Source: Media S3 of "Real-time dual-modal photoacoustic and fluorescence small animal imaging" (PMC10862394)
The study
The authors build a system that takes photoacoustic cross-sections and whole-body fluorescence images of a living mouse together, using a half-ring ultrasound array and an optical window, and test it with the dye indocyanine green (ICG).

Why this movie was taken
It belongs to the dye metabolism test. An anaesthetised male Balb/c nude mouse, held upright in warm water, received ICG (30 µg in total) through the tail vein and was followed for about one hour. Left panel: greyscale photoacoustic cross-section (790 nm excitation; optical absorption by tissue and dye) at the level of the intestines; a green arrow, when shown, marks the intestines. Right panel: whole-body fluorescence (785 nm excitation), ICG signal shown in green; the white line and arrow appear to mark the level of the cross-section. The animal was scanned vertically, about 60 s per cycle. The printed clock runs from 0 to 58 min. Scale bars 2 mm in each panel.

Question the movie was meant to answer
How do the photoacoustic signal at this level and the whole-body fluorescence change over time after dye injection, if at all, and where?

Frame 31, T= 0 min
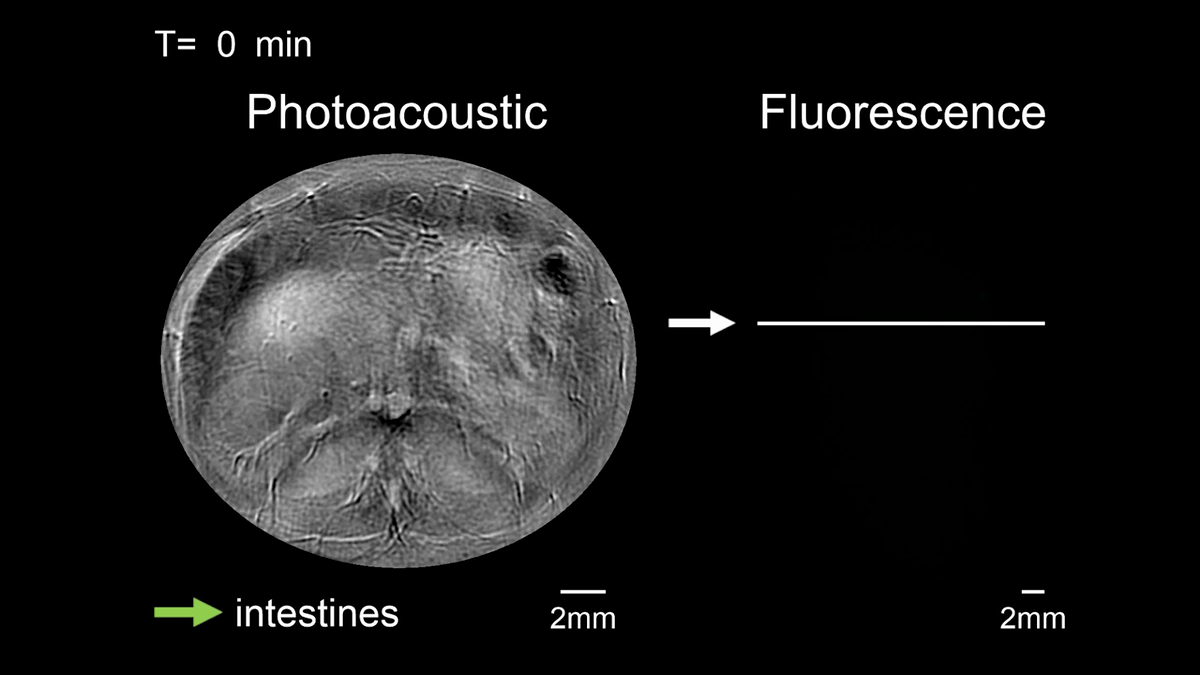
The mouse's liver and gut together form the clearance route this experiment will follow. From other work, ICG injected into a vein binds plasma proteins, mainly albumin and lipoproteins, and so stays largely within vessels. Hepatocytes take it up through transporters of the OATP family and NTCP, then export it essentially unchanged into bile, largely through MRP2. Bile carries it into the duodenum and on down the intestine, with little reabsorption and almost no loss through the kidneys. The intestine at this level should therefore receive dye late, through its lumen, after any brief arrival in the blood of its wall.

At 0 min the animal appears to be at baseline. Whole-body fluorescence is essentially absent, so no appreciable dye is detectable in blood, liver or gut, and tissue autofluorescence is negligible at this display setting. The photoacoustic section already shows anatomy because haemoglobin absorbs at 790 nm, near the wavelength where its oxygenated and deoxygenated forms absorb similarly. Vessels outline the body wall and the paired back muscles flanking the spine, while the abdominal cavity in front holds soft organs, probably including bowel loops beneath the belly wall. Dye arriving here must add absorption to this existing blood and tissue pattern.

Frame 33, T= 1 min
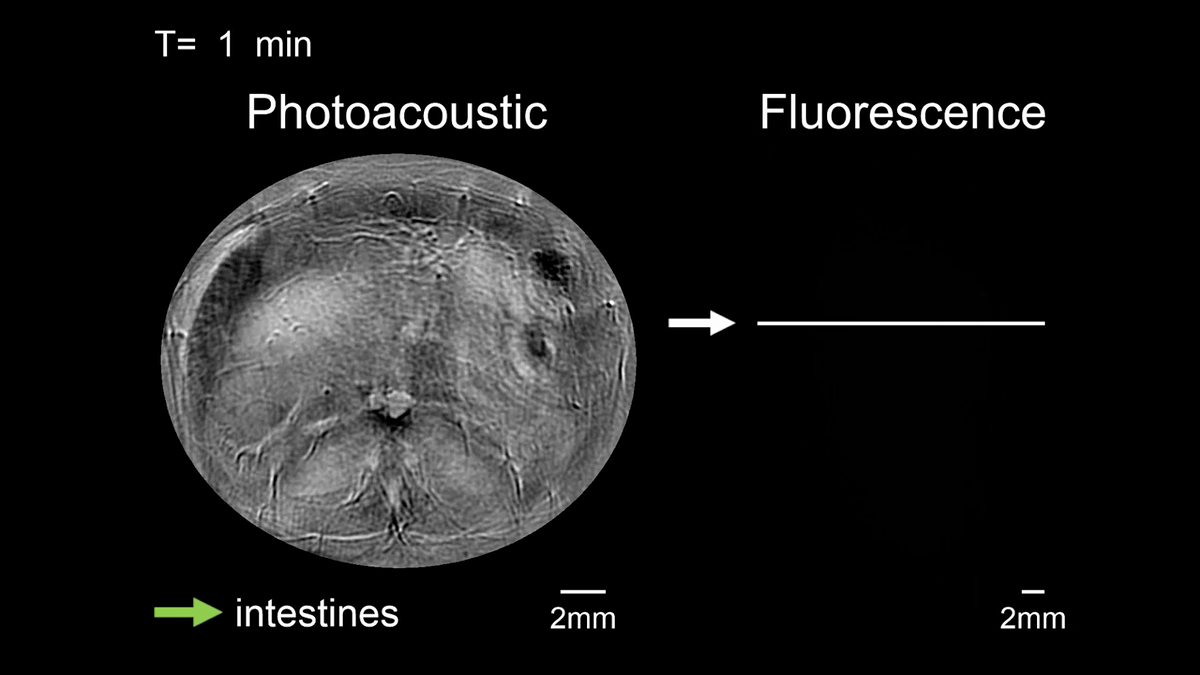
The mouse still seems to be at its pre-dye baseline, and what changes is soft-organ position rather than dye content. Whole-body fluorescence remains essentially absent. From other work, intravenous ICG spreads through the blood within seconds to a minute, so the injection has probably not yet taken effect.

In the section, the back muscles and the vessels around them hold their places, while the front and flank of the abdomen rearrange. A dark, rounded structure near the flank shifts, another deeper one becomes better defined, and the fine vessel-like lines beneath the belly wall redraw. This probably reflects bowel motility and breathing displacing loose viscera around a fixed spine, though a slightly different level on the repeated vertical scan would look similar.

Of the paired structures just in front of the spine, probably the great vessels, one brightens while its partner dims slightly. Circulating dye should raise both, so breathing or slice position is likelier than early dye.

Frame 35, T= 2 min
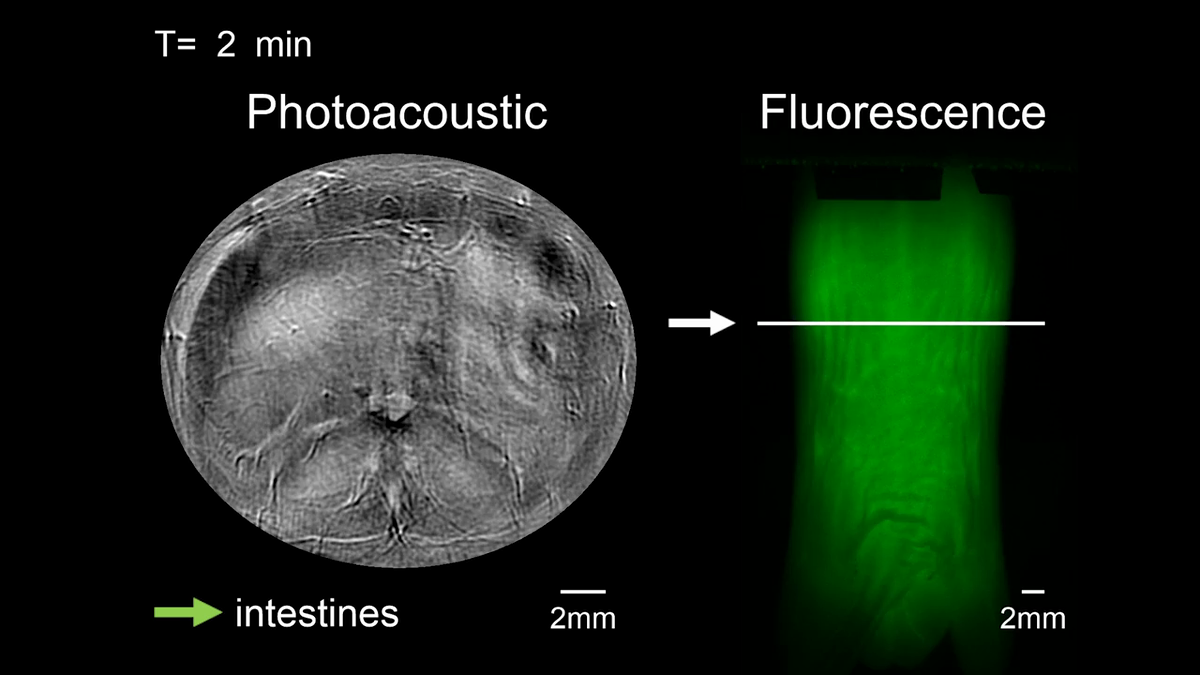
The mouse's circulation has now carried ICG through the trunk, so the blood-borne phase has begun. Between 1 and 2 min, fluorescence goes from essentially absent to broad and fairly even over the mid-abdomen and lower trunk, and to about half that level over the hind limbs. This fits protein-bound dye filling skin and other superficial microvessels, with skin folds as dark creases within the glow. No distinct bowel focus stands out. Absence of a liver focus does not mean that hepatic uptake is waiting: in the companion liver-level scan, apparently of the same mouse on the same clock, the liver lies about 14 mm headward of this section, largely outside this view, and is already very bright at 2 min.

The intestinal section shows no comparable jump. The muscles and great vessels look much as they did at 1 min, while soft viscera shift again and some body-wall vessels look slightly sharper, a change no larger than the earlier ones. Dye in blood must add absorption, but here it is probably masked by haemoglobin's strong background, whereas fluorescence starts from near darkness. Bile-borne dye in the gut lumen is not yet evident.

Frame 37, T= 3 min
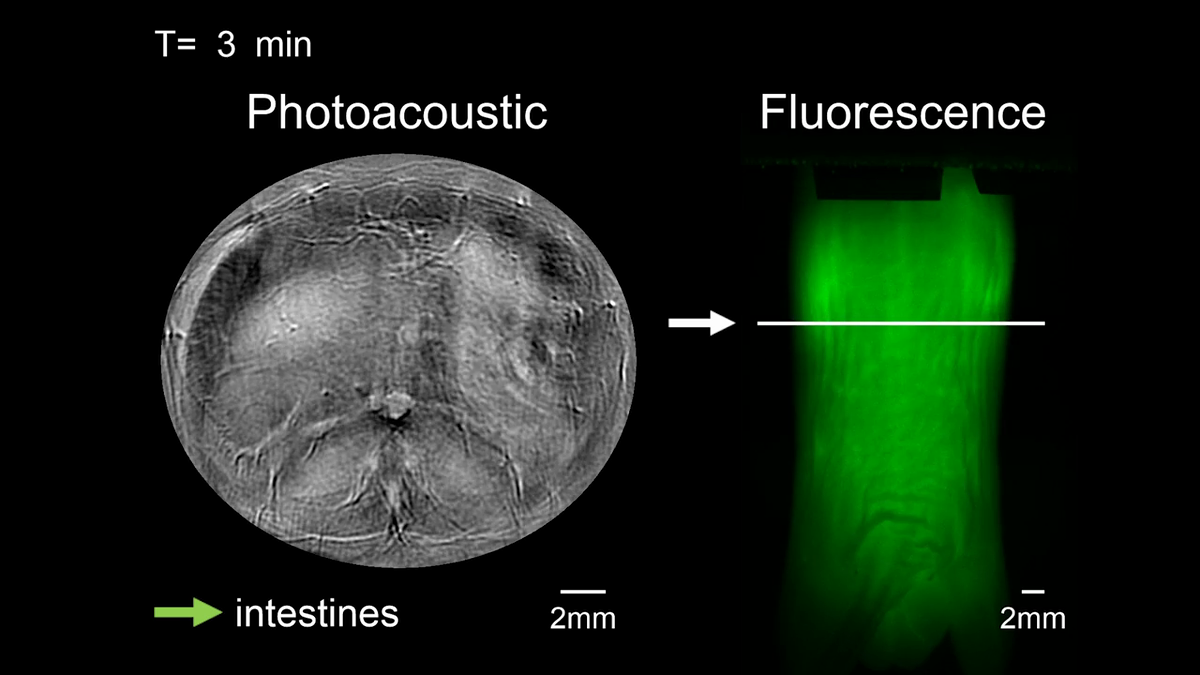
The mouse's abdomen gains more dye-laden blood, and the brightest places in this view are probably other organs than the main liver. Between 2 and 3 min, fluorescence rises modestly over the midline and lower trunk, stays level over the hind limbs, and rises most as two flank patches about 5 mm headward of the section: roughly a third in one, and more in the other, which has a streaked edge. Liver lobes would be a natural first reading, but the companion liver-level scan places the liver further headward, already saturated at this time, with the two flank patches as separate glow tailward of it. A kidney or the spleen, full of dye-laden blood, could give one or both patches. The streaked patch might instead be the lower liver margin or upper bowel. The persistent glow lower down shows that much dye is still circulating.

The intestinal section gains no clear dye signal. The back muscles and great vessels hold steady, while bowel-like structures in one flank and the lines beneath the belly wall rearrange as before, probably through motility and breathing. Dye delivered by bile into the gut lumen is still not evident.

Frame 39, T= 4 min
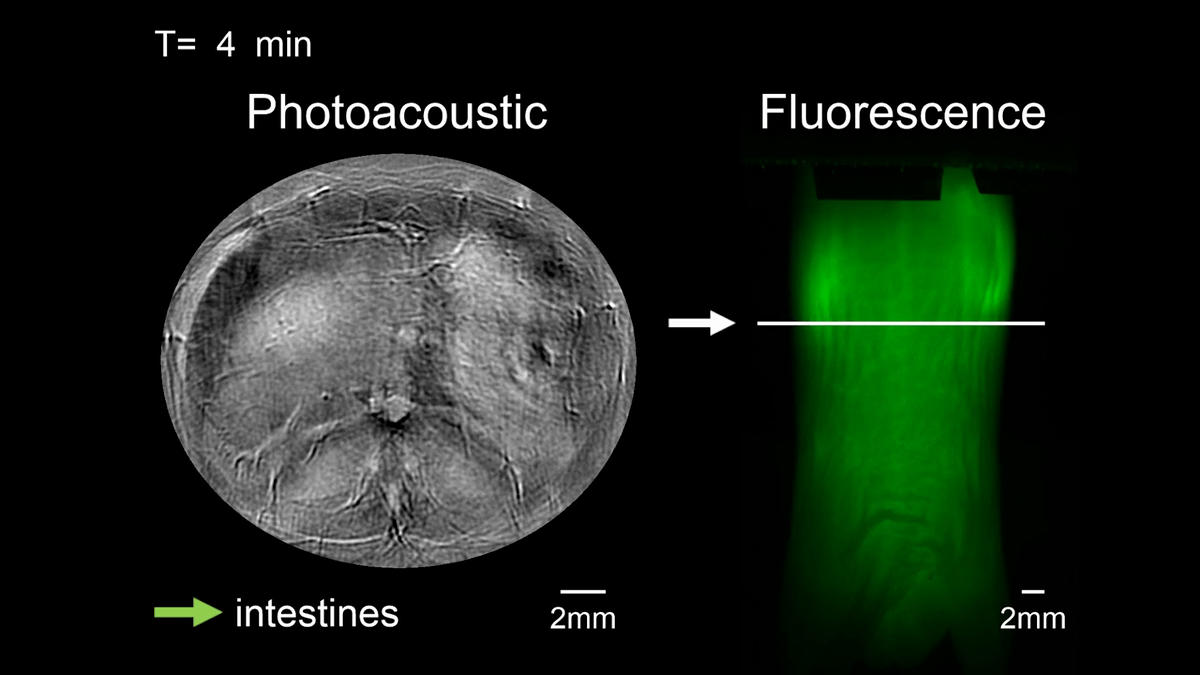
The mouse's blood is now losing ICG, and the liver, mostly beyond this view, is the likeliest destination. Between 3 and 4 min, fluorescence falls by about a fifth over the lower trunk, a quarter over the hind limbs and a sixth over the midline. From other work, ICG's plasma half-life is only about 2 to 4 min (PMC5271138), which fits this pace. The glow that remains shows that clearance is incomplete.

The two flank patches already differ. One loses about an eighth of its signal, nearly following the midline, so it probably reports a blood-rich organ such as kidney or spleen. The streaked patch on the other flank gains slightly while blood loses dye, so it holds some dye outside the circulation, perhaps in the lower liver margin or upper bowel. Dimmer illumination would lower both.

In the intestinal section, the soft viscera in one flank look somewhat brighter and coarser, while the back muscles and great vessels hold steady. This is probably bowel moving or a slightly different slice, since similar shifts occurred before dye arrived. No separate fluorescent focus marks bile-borne dye in the bowel yet.

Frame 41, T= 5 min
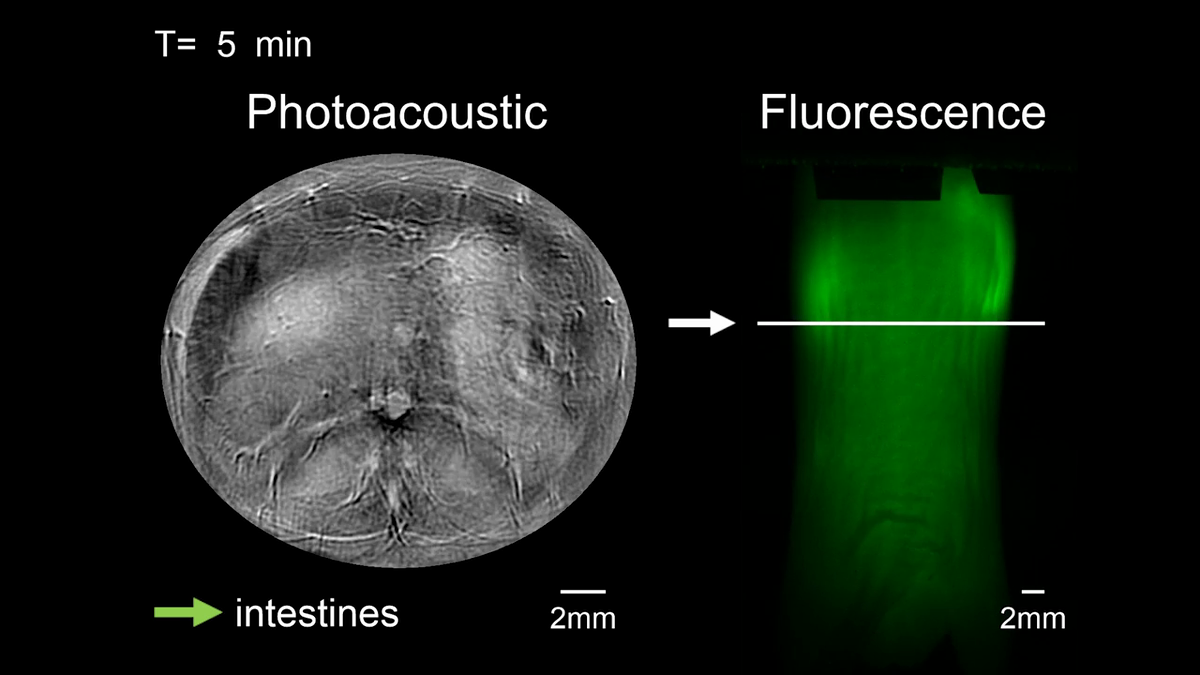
The mouse's plasma continues to lose ICG, while dye in one flank is held outside the blood. Between 4 and 5 min, fluorescence falls by about a fifth to a quarter across the midline, lower trunk and hind limbs. One flank patch falls almost as much, which fits a blood-filled organ. The streaked patch on the opposite flank does not change, so its dye is either retained or being replaced as fast as blood over it clears. The lower liver margin or the first bile-fed bowel could do this; nothing here separates them. The companion liver-level scan shows the liver itself still near saturation, so hepatocytes are holding the dye that the blood loses.

The intestinal section shows no matching loss or gain of absorption: the back muscles and great vessels persist, while the bowel-like structures in one flank rearrange and blur, as motility or a slice shift did before. No distinct bowel focus of dye has appeared in fluorescence, so luminal delivery remains undetected.

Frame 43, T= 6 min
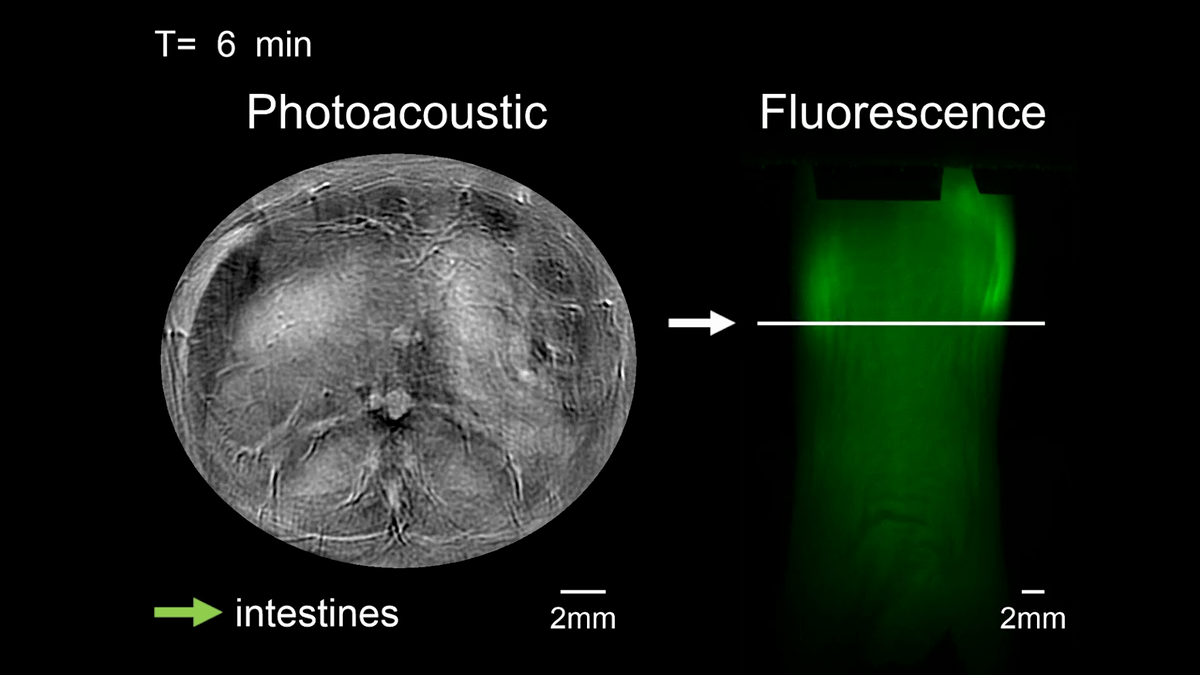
The mouse's blood goes on losing ICG, for a third successive minute. Fluorescence drops by about a fifth across the midline and lower trunk, with the remaining glow showing that some dye still circulates. One flank patch now falls by the same fraction as that blood signal, which supports a blood-rich organ such as kidney or spleen rather than a place that takes up dye. The streaked patch on the other flank loses only a few per cent and keeps a sharp edge. Its stability against falling blood still points to dye in the lower liver margin or upper bowel, tailward of the main liver.

In the section, rounded, dark-centred profiles in one flank and beneath the belly wall become better defined, probably bowel loops moved by motility or cut at a slightly different level. Arriving dye should raise absorption in their lumens, yet these remain dark, and fluorescence shows no new bowel focus. Luminal delivery is still undetected.

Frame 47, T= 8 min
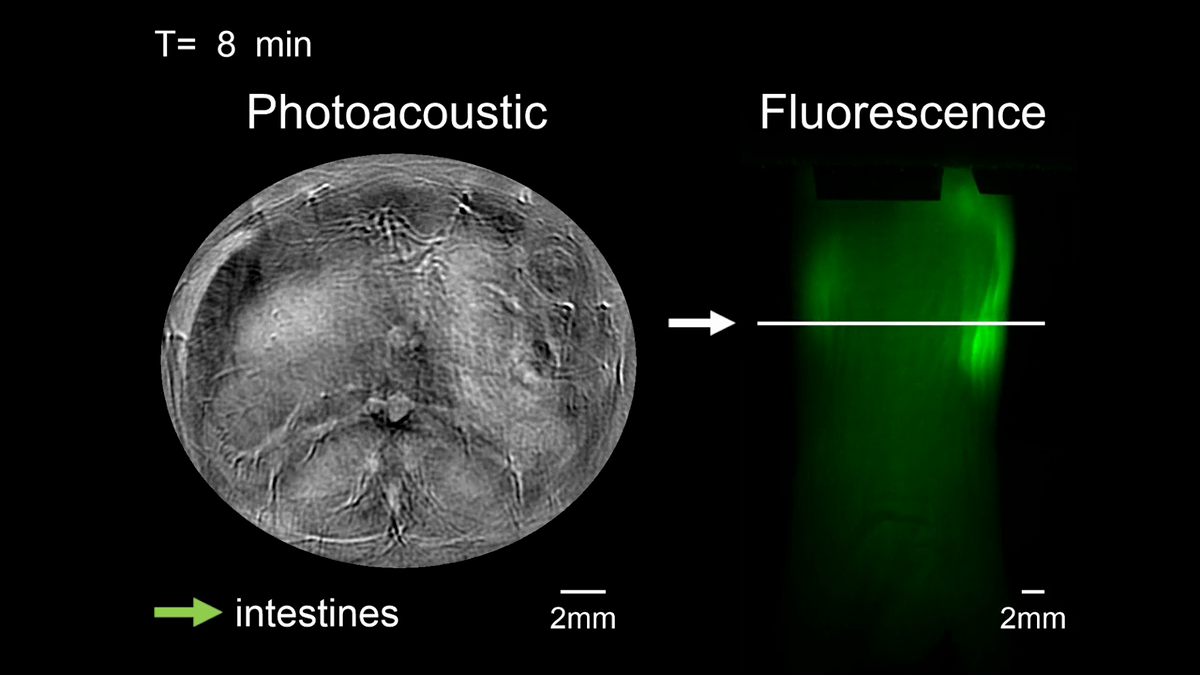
The mouse's liver has probably begun delivering ICG into the small intestine through bile. By 7 min a new fluorescent focus has appeared in one flank, continuing tailward from the streaked patch across the section level. By 8 min it is brighter and broader, the brightest spot in this field, while blood-borne signal elsewhere and the opposite flank patch keep fading. A local gain against falling plasma dye needs concentrated delivery, and dye-laden bile filling a proximal loop, perhaps duodenum, fits the place and pace. The companion liver-level scan shows the same focus well tailward of the still brighter liver and joined to it along the flank by a thin streak, so a displaced liver edge is unlikely. Peristalsis could explain the abrupt first appearance, although a dye-filled loop shifting toward the skin could contribute. The streak that stayed bright at 6 min may therefore already have included dye in bile or upper bowel.

In the section, loops beneath the belly wall and in one flank rearrange, but none gains absorption clearly beyond earlier shifts, so photoacoustic confirmation of luminal dye is still lacking.

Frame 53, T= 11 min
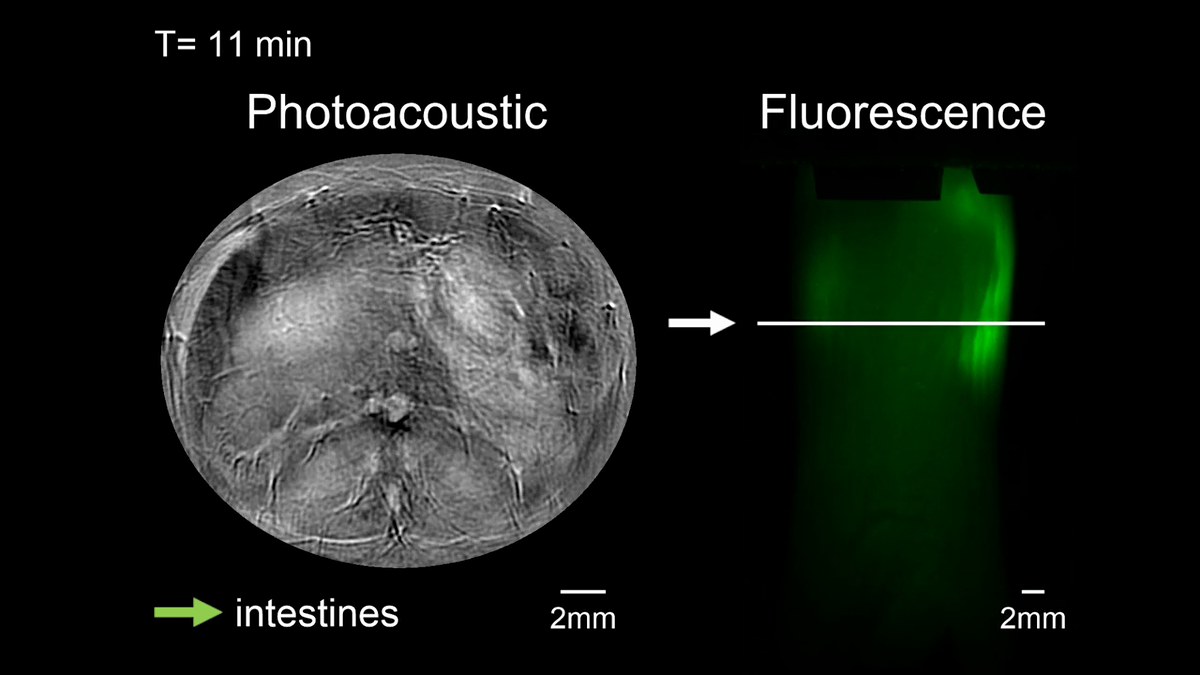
The mouse keeps clearing ICG from blood, while the dye-filled flank focus holds in place rather than moving down the gut. Between 8 and 11 min, fluorescence fades further over the midline, lower trunk and hind limbs, and the opposite flank patch sinks with it, as a blood-filled organ should. The focus dims by 9 min, then partly recovers by 11 min, with its tailward end unmoved. A superficial loop receiving bile while peristalsis mixes its contents or passes some deeper could do this, as could small shifts of the loop against the skin. Its persistence fits concentrated dye in bile or bowel, and excludes blood as its main source.

In the section, a rounded, probably bowel-like profile between midline and flank gains a clear outline by 10 min and looks brighter by 11 min. Luminal dye is possible, but the bright tissue on the opposite side also brightens briefly at 10 min and neighbouring loops rearrange, so motility or slice position remains as likely.

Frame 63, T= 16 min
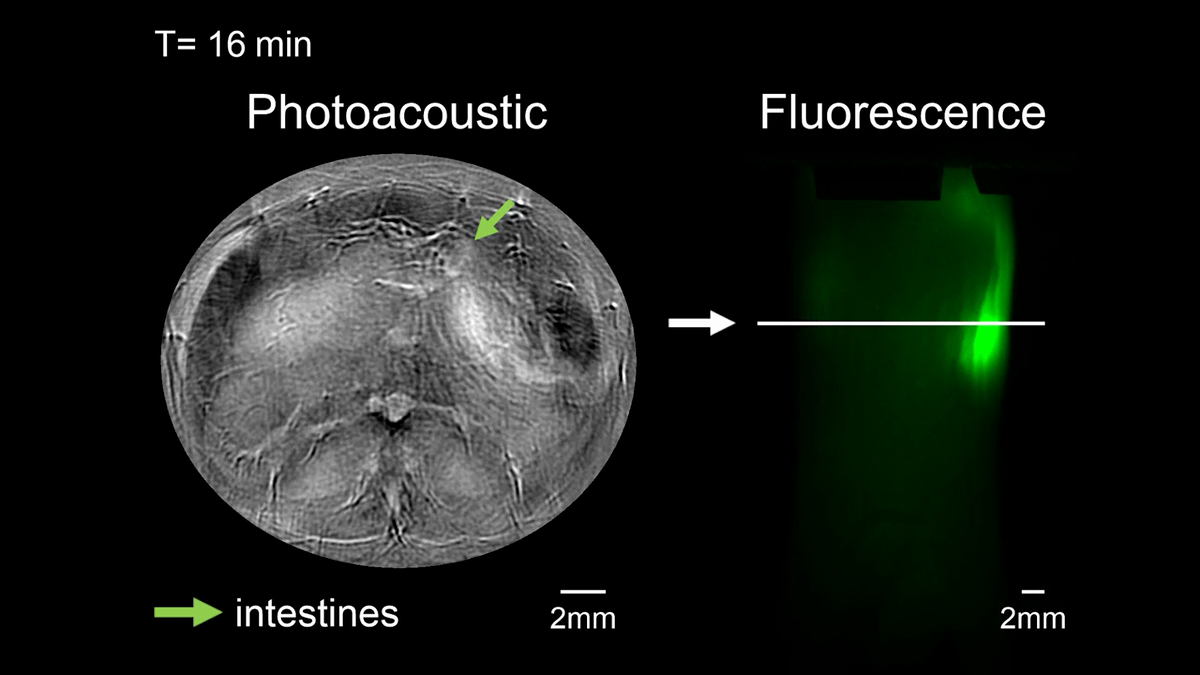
The mouse's bowel now appears to receive a fresh load of bile-borne ICG. Between 11 and 15 min the flank focus narrows and dims slightly, while the glow elsewhere in the trunk fades and the opposite flank patch nearly merges with its surroundings. At 16 min the focus brightens abruptly at and just tailward of the section level, without a matching rise in the headward streak. Blood cannot supply such a local gain. A bolus of bile, or peristalsis gathering dye in a superficial loop, fits better, though a loop pressing closer to the skin could add to the jump.

In the section, the rounded profile seen at 11 min gives way by 13 min to a curved band beside a dark flank structure, and the band stays bright to 16 min. The authors' arrow now marks intestine near its belly-side end. Luminal dye is more plausible than before, because the back muscles do not brighten similarly, but the band's changing shape means motility or slice position still contributes.

